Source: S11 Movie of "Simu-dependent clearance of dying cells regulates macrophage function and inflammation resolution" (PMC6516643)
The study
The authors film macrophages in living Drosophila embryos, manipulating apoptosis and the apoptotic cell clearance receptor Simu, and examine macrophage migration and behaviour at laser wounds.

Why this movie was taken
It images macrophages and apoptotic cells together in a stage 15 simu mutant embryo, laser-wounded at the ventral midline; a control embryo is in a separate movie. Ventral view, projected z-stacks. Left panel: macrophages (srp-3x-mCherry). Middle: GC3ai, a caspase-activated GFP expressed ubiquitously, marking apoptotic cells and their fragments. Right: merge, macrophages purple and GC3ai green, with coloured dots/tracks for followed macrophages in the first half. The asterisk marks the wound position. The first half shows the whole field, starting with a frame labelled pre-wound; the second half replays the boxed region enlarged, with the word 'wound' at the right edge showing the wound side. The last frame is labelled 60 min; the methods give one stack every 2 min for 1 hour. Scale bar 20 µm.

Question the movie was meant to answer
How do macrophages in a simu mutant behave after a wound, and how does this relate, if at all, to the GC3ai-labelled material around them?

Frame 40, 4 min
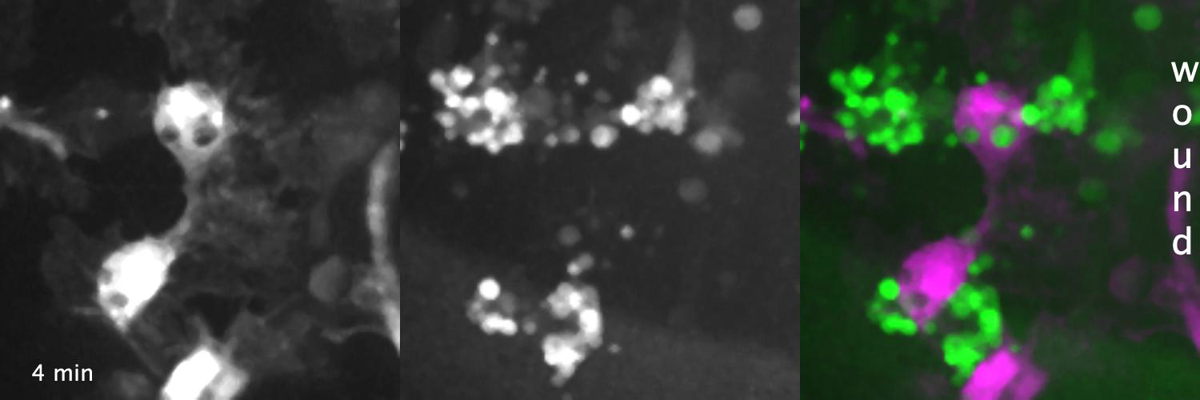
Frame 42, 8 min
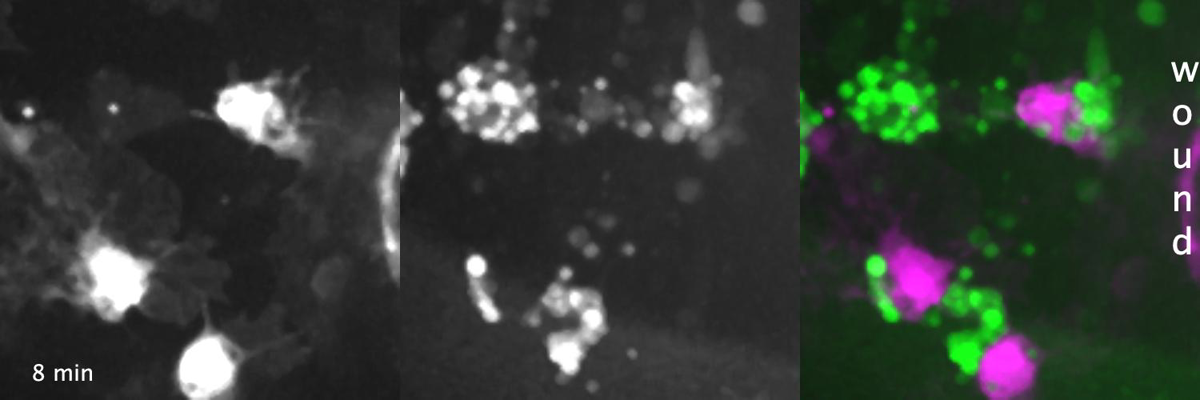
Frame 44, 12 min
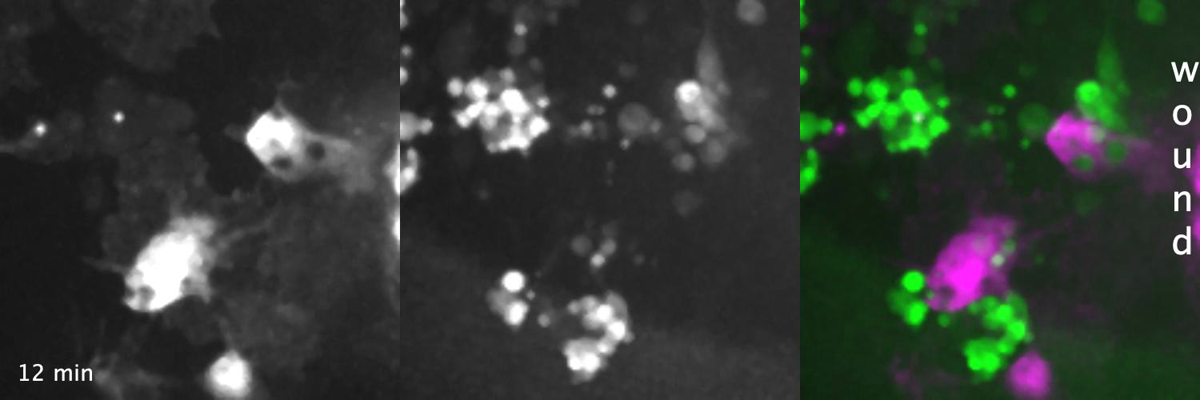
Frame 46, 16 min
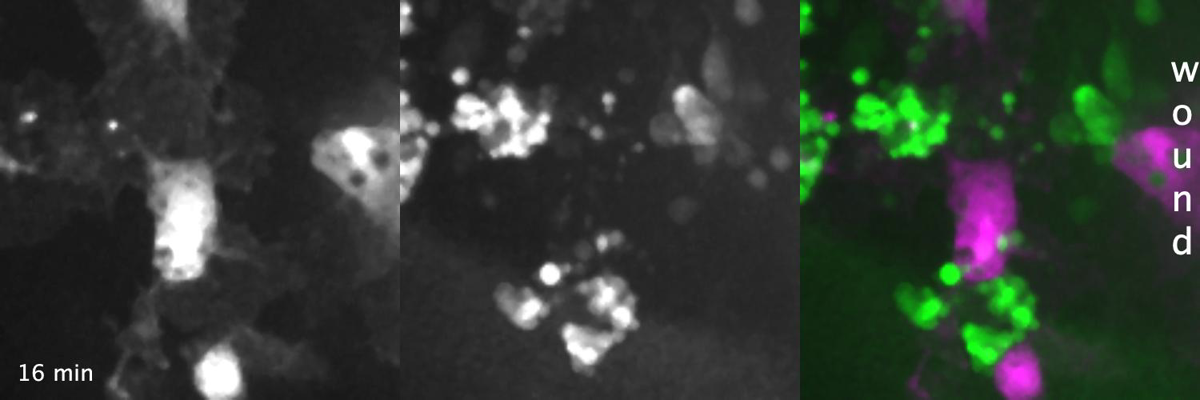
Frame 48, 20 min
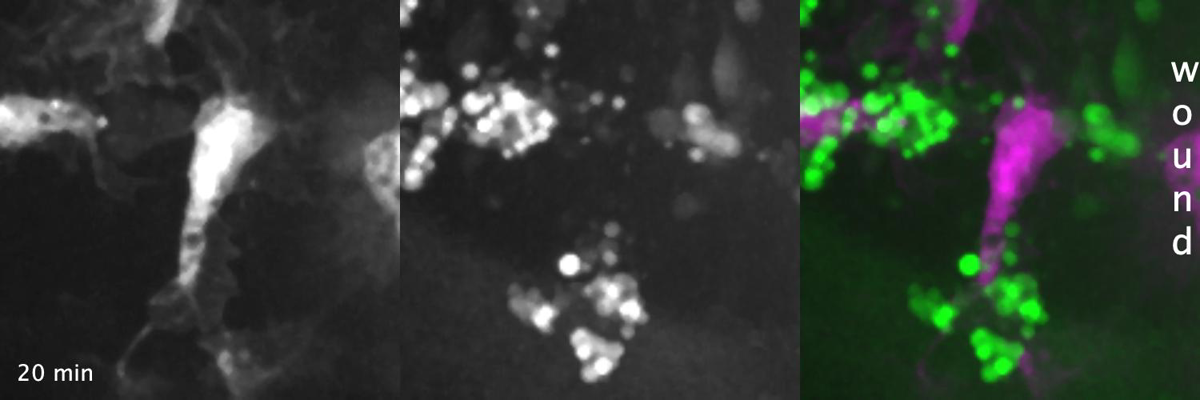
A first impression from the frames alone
A passing macrophage appears to pick up a stationary mCherry particle and carry it on its flank for about 30 min without visibly internalising it. The notes do not mention this. A tiny bright particle in the macrophage channel, with no obvious GC3ai, sits almost still from about 4 to 20 min near where another macrophage withdrew an arm. The vacuolated macrophage reaches it at about 20-26 min. From 28 min a similar bright point rides on that cell's edge. It stays on the side or shoulder through the surge, the stop, corpse capture and repolarisation to 60 min, and projects from the outline at 48-56 min. A second, similar point farther from the wound stays nearly in place for most of the replay, so tissue drift does not explain the transport. My inference is that the particle is a macrophage-derived remnant (retraction-fibre fragment or migrasome-like body) that adheres to another macrophage. It remains lateral rather than sweeping to the rear, and is not taken into a visible vacuole while GC3ai bodies are. A Simu-independent adhesion step without ingestion, or sorting by corpse type, would be new here. A small intracellular aggregate at the cortex, unrelated to the earlier particle, is the main alternative.

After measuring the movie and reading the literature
Macrophage picks up a speck and carries it
In one fly embryo lacking a dead-cell receptor, a crawling immune cell passes two tiny red specks that look like immune-cell debris, leaves one behind, and appears to carry the other about 20 micrometres at its edge for half an hour without visibly swallowing it.

A macrophage crossing the midline of this simu mutant appears to collect one tiny mCherry-bright particle and keep it at its edge for the rest of the movie. This is one event: one of two tracked particles, and one of three macrophage-particle contacts. Depth, origin and frequency cannot be tested here.

Two particles appear within 4 min of wounding beside retracting macrophage protrusions. P1 starts as an elongated scrap and rounds up; P2 starts as a knob on the edge of the trailing macrophage. Each is about 1.2 um wide in the image. Before contact they move only about 2 um net.

At 20 min the trailing macrophage reaches both. Its tip touches P1 while its flank overlies P2. P2 is free again at 28 min. P1 has left its place, and a dot of similar brightness sits beside the cell tip at 24 min, then at the cell edge. From 18 to 40 min P1 is displaced 22.5 um and P2 0.9 um. Drift cannot do that, and the proposed refutation fails. The dot protrudes at 38 and 48 min but otherwise lies 0.6-1 um inside the outline, so a shallow phagosome is possible.

Evidence against must be stated. Only 6 of 20 carried frames pass strict spot criteria; the dot is lost at 34 min and ambiguous at 22 and 30-32 min. Other edge-like spots occur on the carrier at 54-56 min and in 11 of 32 control frames. A substituted cortical spot therefore remains possible (0.25).

The interpretation needs trimming. The carrier may not be 'another' macrophage: it was beside both sites at 0-4 min, retreated and returned. Lack of GC3ai can be judged only after P1 leaves the cluster it overlies. Sorting is unsupported, since the same cell left P2. Independence from Simu is true only in that this embryo is mutant; carriage was seen in 0 of 4 other movies, only one tested comparably.

The passages read in the source paper treat only GC3ai fragments and wound debris. Fig 7c' shows this cell with an unremarked nub; S4 Fig shows free mCherry puncta in a control. Migrasomes are the nearest known objects: 0.5-3 um, made on retraction fibres, engulfed by other cells. My searches found no report in fly embryos.

One credible, unreported event of modest weight. Fast mosaic z-stacks with a membrane marker would settle it.

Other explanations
1. P1 was swallowed or lost at about 22 min and a separate cortical aggregate, bleb or vacuole rim of the carrier was then tracked (about 0.25). For: frame 49 is ambiguous, 53-55 are poor, the dot sits inside the outline, and other edge-like spots exist: three hits on the carrier itself at frames 65-66, and 15 hits in 11 of 32 control replay frames, DoG up to 62. Against: a free-looking dot at frame 50 beside the tip with free-dot size and amplitude, no residual at the old site; the control hits are at scattered positions and I saw none persist, though they were not linked into tracks.

2. P1 was internalised in a small superficial phagosome (about 0.35, overlapping the best explanation). For: 0.6-1 um inside the outline from frame 51. Against: it protrudes at 57 and 62. Projection cannot decide, and a body of about 1 um might make no visible dark vacuole.

3. Embryo or tissue drift (below 0.02). P2 moves 1 um net while P1 moves over 20 um.

4. Camera or display artefact, replayed frames or bleed-through (below 0.03). The dots have finite width, occur in both halves of the file, move with the cell, and P1 has no green peak late.

5. P1 belongs to a GC3ai-positive dying cell or a dim mCherry veil under the cluster (about 0.15). For: it overlies the cluster and a dim mCherry patch in frames 40-48. Against: bright mCherry, no GC3ai peak once off the cluster, birth beside macrophage protrusions.

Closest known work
Nearest opened: PMC10120322 (migrasome review, passages read). Migrasomes of 0.5-3 um form on retraction fibres, are made by macrophages among others, and are engulfed by other cells. Same: size range, birth near retracting protrusions, contact by a later cell. Differs: no tetraspanin marker or proof of origin here. What is left as new: one apparent carriage at the edge for about 30 min without visible ingestion, in a fly embryo.

PMC6516643 (source, opened): same movie, macrophage-GC3ai contacts; mCherry particles not described in the passages read.

PMC10952863 (fly embryo efferocytosis review, passages read): corpse and debris uptake; no carried macrophage remnant in the passages returned.

PMC7262594 and PMC5844306 (word searches only): nothing relevant.

Abstracts only: PMC7806483 (neutrophil trails; no pickup described), PMC10319857 (macrophage migrasomes sticking to vessels), PMC6746390 (conidia passed between phagocytes in zebrafish).

Searches for Drosophila migrasomes or macrophage remnants found no fly embryo report.

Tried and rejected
1. Automatic free-punctum counts in the full-field half caught nuclei, wound debris and cell parts; not used. A stricter tracker recovered P1 and P2 in S11 among other, static or wound-side hits, and one static dot in S10: too few for comparing genotypes.
2. Green registration between frames is confounded by moving corpses; P2 was used as the local drift reference.
3. Gaussian fits on bright cytoplasm (FWHM over 15 px) were discarded; brightness comparison rests on 4 clean frames.
4. The S4 detector gave mostly unlinked hits; its near-null is not evidence of absence.
5. Sorting by corpse type rejected: the same cell left P2 behind.
6. Withdrawn from my first version: 'no comparable dot on this carrier' and 'few edge puncta on other cells'; a check shows some. Speeds were also corrected from per minute to per frame.
7. A third faint dot (near x 94, y 132 in full-field frames 8-16) was seen but its fate was not resolved.

